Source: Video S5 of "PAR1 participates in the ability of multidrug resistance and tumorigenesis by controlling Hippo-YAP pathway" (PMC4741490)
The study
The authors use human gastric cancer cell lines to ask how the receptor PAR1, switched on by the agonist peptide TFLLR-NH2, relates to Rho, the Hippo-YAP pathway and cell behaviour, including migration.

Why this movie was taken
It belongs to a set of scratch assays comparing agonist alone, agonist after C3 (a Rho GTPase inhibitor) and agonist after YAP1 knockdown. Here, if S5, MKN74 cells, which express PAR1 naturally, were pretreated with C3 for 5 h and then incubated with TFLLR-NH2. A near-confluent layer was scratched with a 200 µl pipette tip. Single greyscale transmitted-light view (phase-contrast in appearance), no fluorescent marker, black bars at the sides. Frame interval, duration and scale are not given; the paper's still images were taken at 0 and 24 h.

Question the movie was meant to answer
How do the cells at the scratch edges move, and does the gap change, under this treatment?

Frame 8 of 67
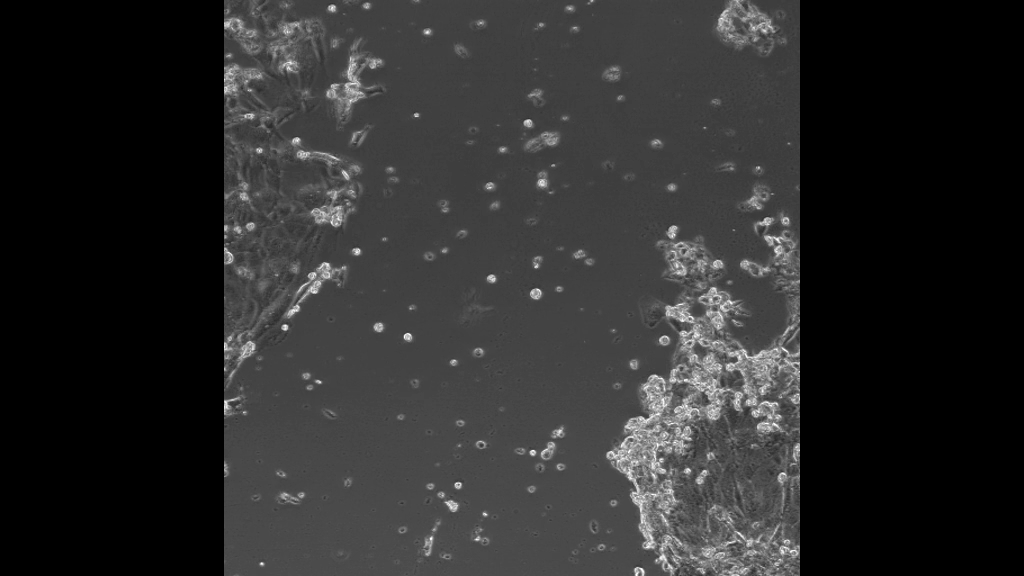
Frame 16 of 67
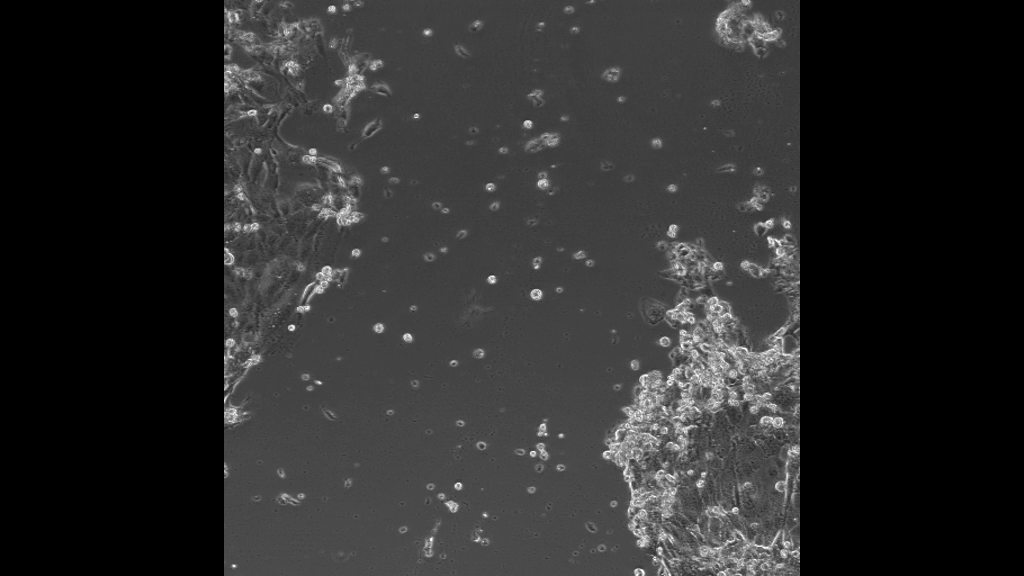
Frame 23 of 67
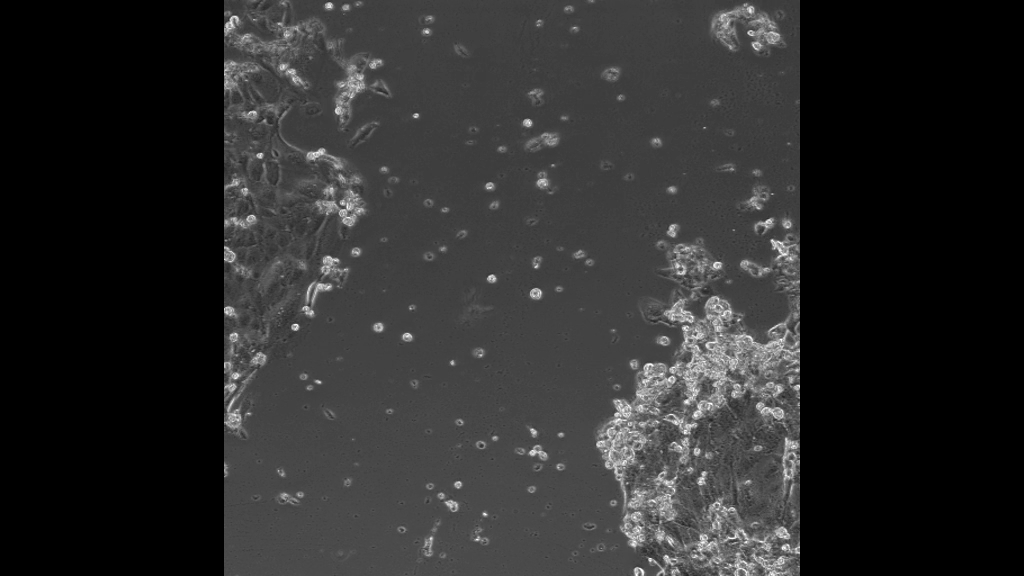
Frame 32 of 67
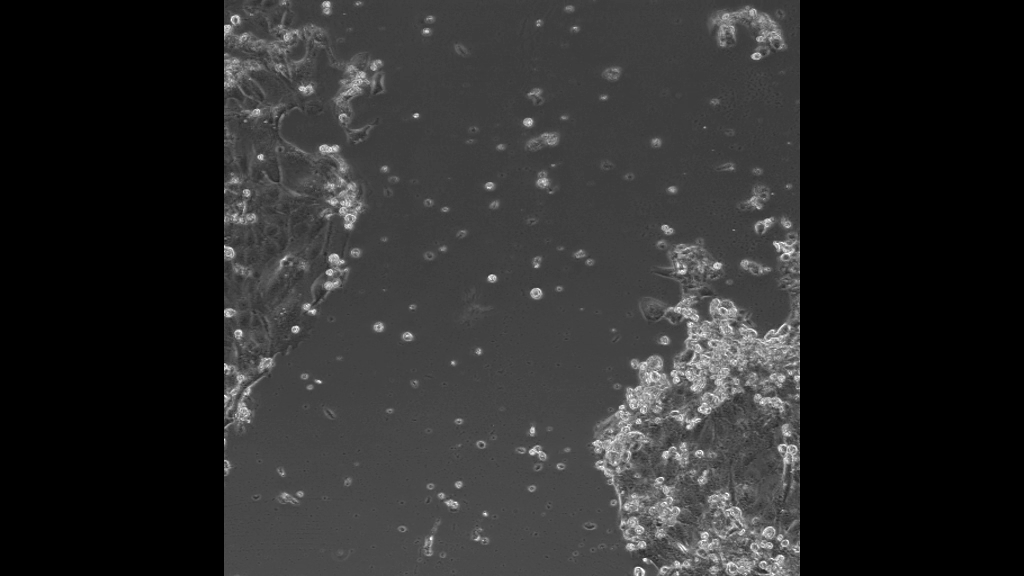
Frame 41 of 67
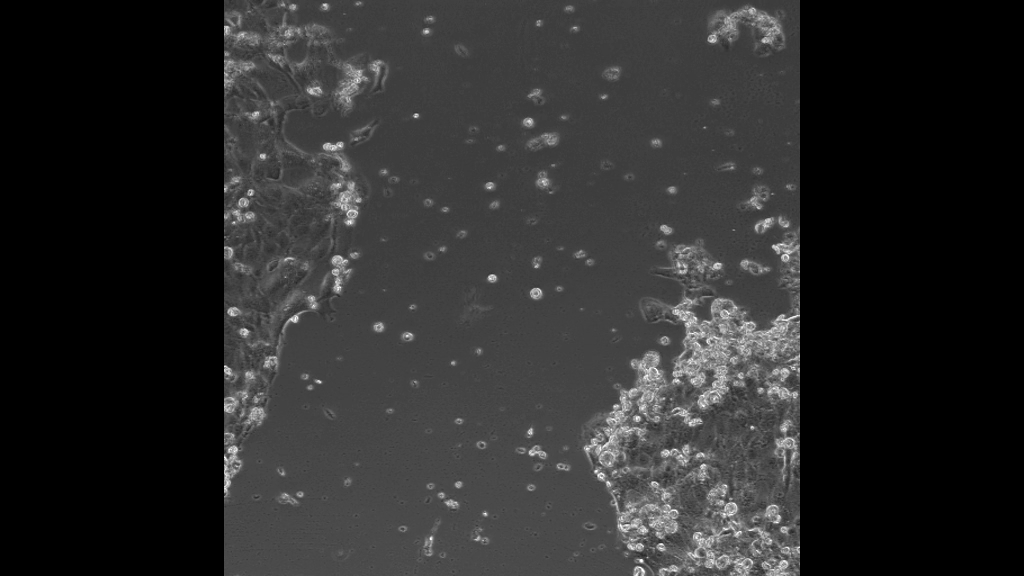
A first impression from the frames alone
The right heap thins and coarsens into clumps while the flat layer extends to the front, as if piled cells feed the advance. Seen: in early frames a nearly continuous pile of rounded cells lies between the flat layer and the gap. By frames 56-66 flat cells reach almost to the leading tip, and the pile has become separate clumps and chains. No matching wave of loose cells appears in the gap. Inference: some piled cells may re-enter the monolayer, so the tip would gain ground by conversion from a pile to a sheet, resembling tissue wetting, as well as by crawling and division. Clumps compacting on top of the layer could be the opposite, dewetting, process. This matters because wound area would then score tissue relaxation as migration. Clumping alone, or cells leaving the focal plane, could also explain the thinning.

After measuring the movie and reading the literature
Heaped scratch edge breaks up as it advances
At one heaped scratch edge the pile of rounded cells moves into the gap and breaks into clumps while flat cells come to reach the front, but an equally heaped stretch beside it hardly advanced, so the pile alone does not explain the advance.

First, what went against the idea. If heaped cells feed the advance, equally heaped margins should advance alike. They did not: the lower right heap advanced 50.5 px, but the upper stretch of the same margin, nearly as deep, advanced 3 px and its pile consolidated. Within single edges, initial depth of pile did not predict advance in any of five stretches. Tests that would settle the cause, following single piled cells, measuring height and blocking division, cannot be done on this movie.

What is seen is narrower but real. In the lower right wedge the pile goes from one dominant piece to pieces no larger than about a quarter to a third of it, and its depth at the margin falls from 41-52 to 14 px. Flat cells come to reach the edge. The pile barely thins in area: 7% less than at the start, 15% less than at its peak, with unchanged summed brightness. It is mainly rearranged.

The outer pile moves into the gap at 0.92 px per frame in the first 20 frames while the layer behind hardly moves. This could mean that a compacted margin is opening out. The rope-like edge in s007, the only other movie with a comparable heaped margin, widens from 45 to about 70 px and breaks into patches. Altogether 2 of 3 heaped stretches advanced about 51 px, against 16-19 px for the two flatter edges of the same fields. Yet the clean s007 edge also advances at its front while the layer behind is still, and area-based measures shrink the difference or, in one clipped case, remove it.

So local opening of a crumpled margin and ordinary crawling with passive rounded cells remain about equally good. The wetting idea in its strict form, piled cells entering the layer, has no directly seen event, and in s007 the pile area grows. Clumping on top occurs but cannot move the margin forward.

The source paper does not discuss margins. Its Figure 6E, viewed enlarged, shows ragged or bright-rimmed MKN74 scratches at 0 h; the text compares only treatments. Spreading of an aggregate through an expanding monolayer is established, and uneven velocity along a wound edge is also known. What is left is a small description: two heaped scratch margins that spread and broke up, and one that did not. It is a reason to record margin state in scratch assays, not evidence that closure was mis-scored.

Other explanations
1. Ordinary crawling at the front, with rounded cells carried along or left on top; the heap plays no part (about 40%). For: the equally heaped upper stretch did not advance; no within-edge effect of depth; the clean s007 edge has the same kind of front gradient; clumps stay while the sheet edge passes. Against: 2 of 3 heaped stretches out-advanced the flatter edges.

2. Piled cells re-enter the layer, as in wetting (about 15% as a main contribution; overlaps with the best explanation). For: flat area rises as pile area falls late; if a spread cell covers several rounded ones (assumption), the small fall could matter. Against: 0 piled cells were seen flattening; brightness is unchanged; pile area rises from 14.7k to 24.6k px in s007.

3. Clumping or dewetting of cells on top, alone (about 10%). For: the lower patch gathers into rosettes and the upper pile consolidates. Against: does not explain forward movement of the outer pile.

4. Cell division: not measured, not excluded.

5. Drift, focus or display artefact (under 5% for break-up): registered and sharp throughout.

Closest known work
Nearest: PMC5691206 (opened): an aggregate spreads by a monolayer film fed by entry of cells from the aggregate. Same: a pile beside an expanding flat layer. Differs: a deposited aggregate, with entry of cells as part of the account; here a scratch margin, entry not shown.
PMC11285874 (opened): monolayer expands from an aggregate until the aggregate may be depleted; describes wetting and dewetting. Same and different as above.
PMC3167843 (opened): free space versus cell damage; sheet retraction after denudation; compares with scratch. No opening heap in the passages read.
PMC6718675 (opened): dead cells accumulate along scratched borders. Relevant to the rounded cells; no respreading in the passages read.
PMC7991799 (opened): velocity differs strongly along one wound edge. This fits the uneven advance here.
PMC5810785 (opened): barrier avoids edge damage.
Left as new: only the description of two heaped MKN74 scratch margins spreading and breaking up.

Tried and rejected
Claim that heaped edges generally advance 2-4 times further: withdrawn after a check (2 of 3 stretches; no within-edge relation). Claim that motion divergence is a mark of heaps: withdrawn, since the clean s007 edge shows it too. Slowing of the front as support: withdrawn, since the front profile slows but the median edge position advances fairly steadily (635, 618, 607, 593, 580 at frames 1, 16, 31, 46, 66).

Other limits: the first segmentation was too generous and cut off the tip; a check crashed; the first flow map was too coarse. Areas in a check were clipped; there the lower left of the main movie gained 93.5 px per edge px, largely from a curtain entering the field, so 'left edge' figures depend on the region chosen. S4 gave 31.5 px advance at a clean edge, but its registration wandered 24 px sideways, so the value is not trusted; another treatment and timing in any case. The 'clean' edges also carry some bright cords. Minimum edge x in a check was contaminated by debris and not used.

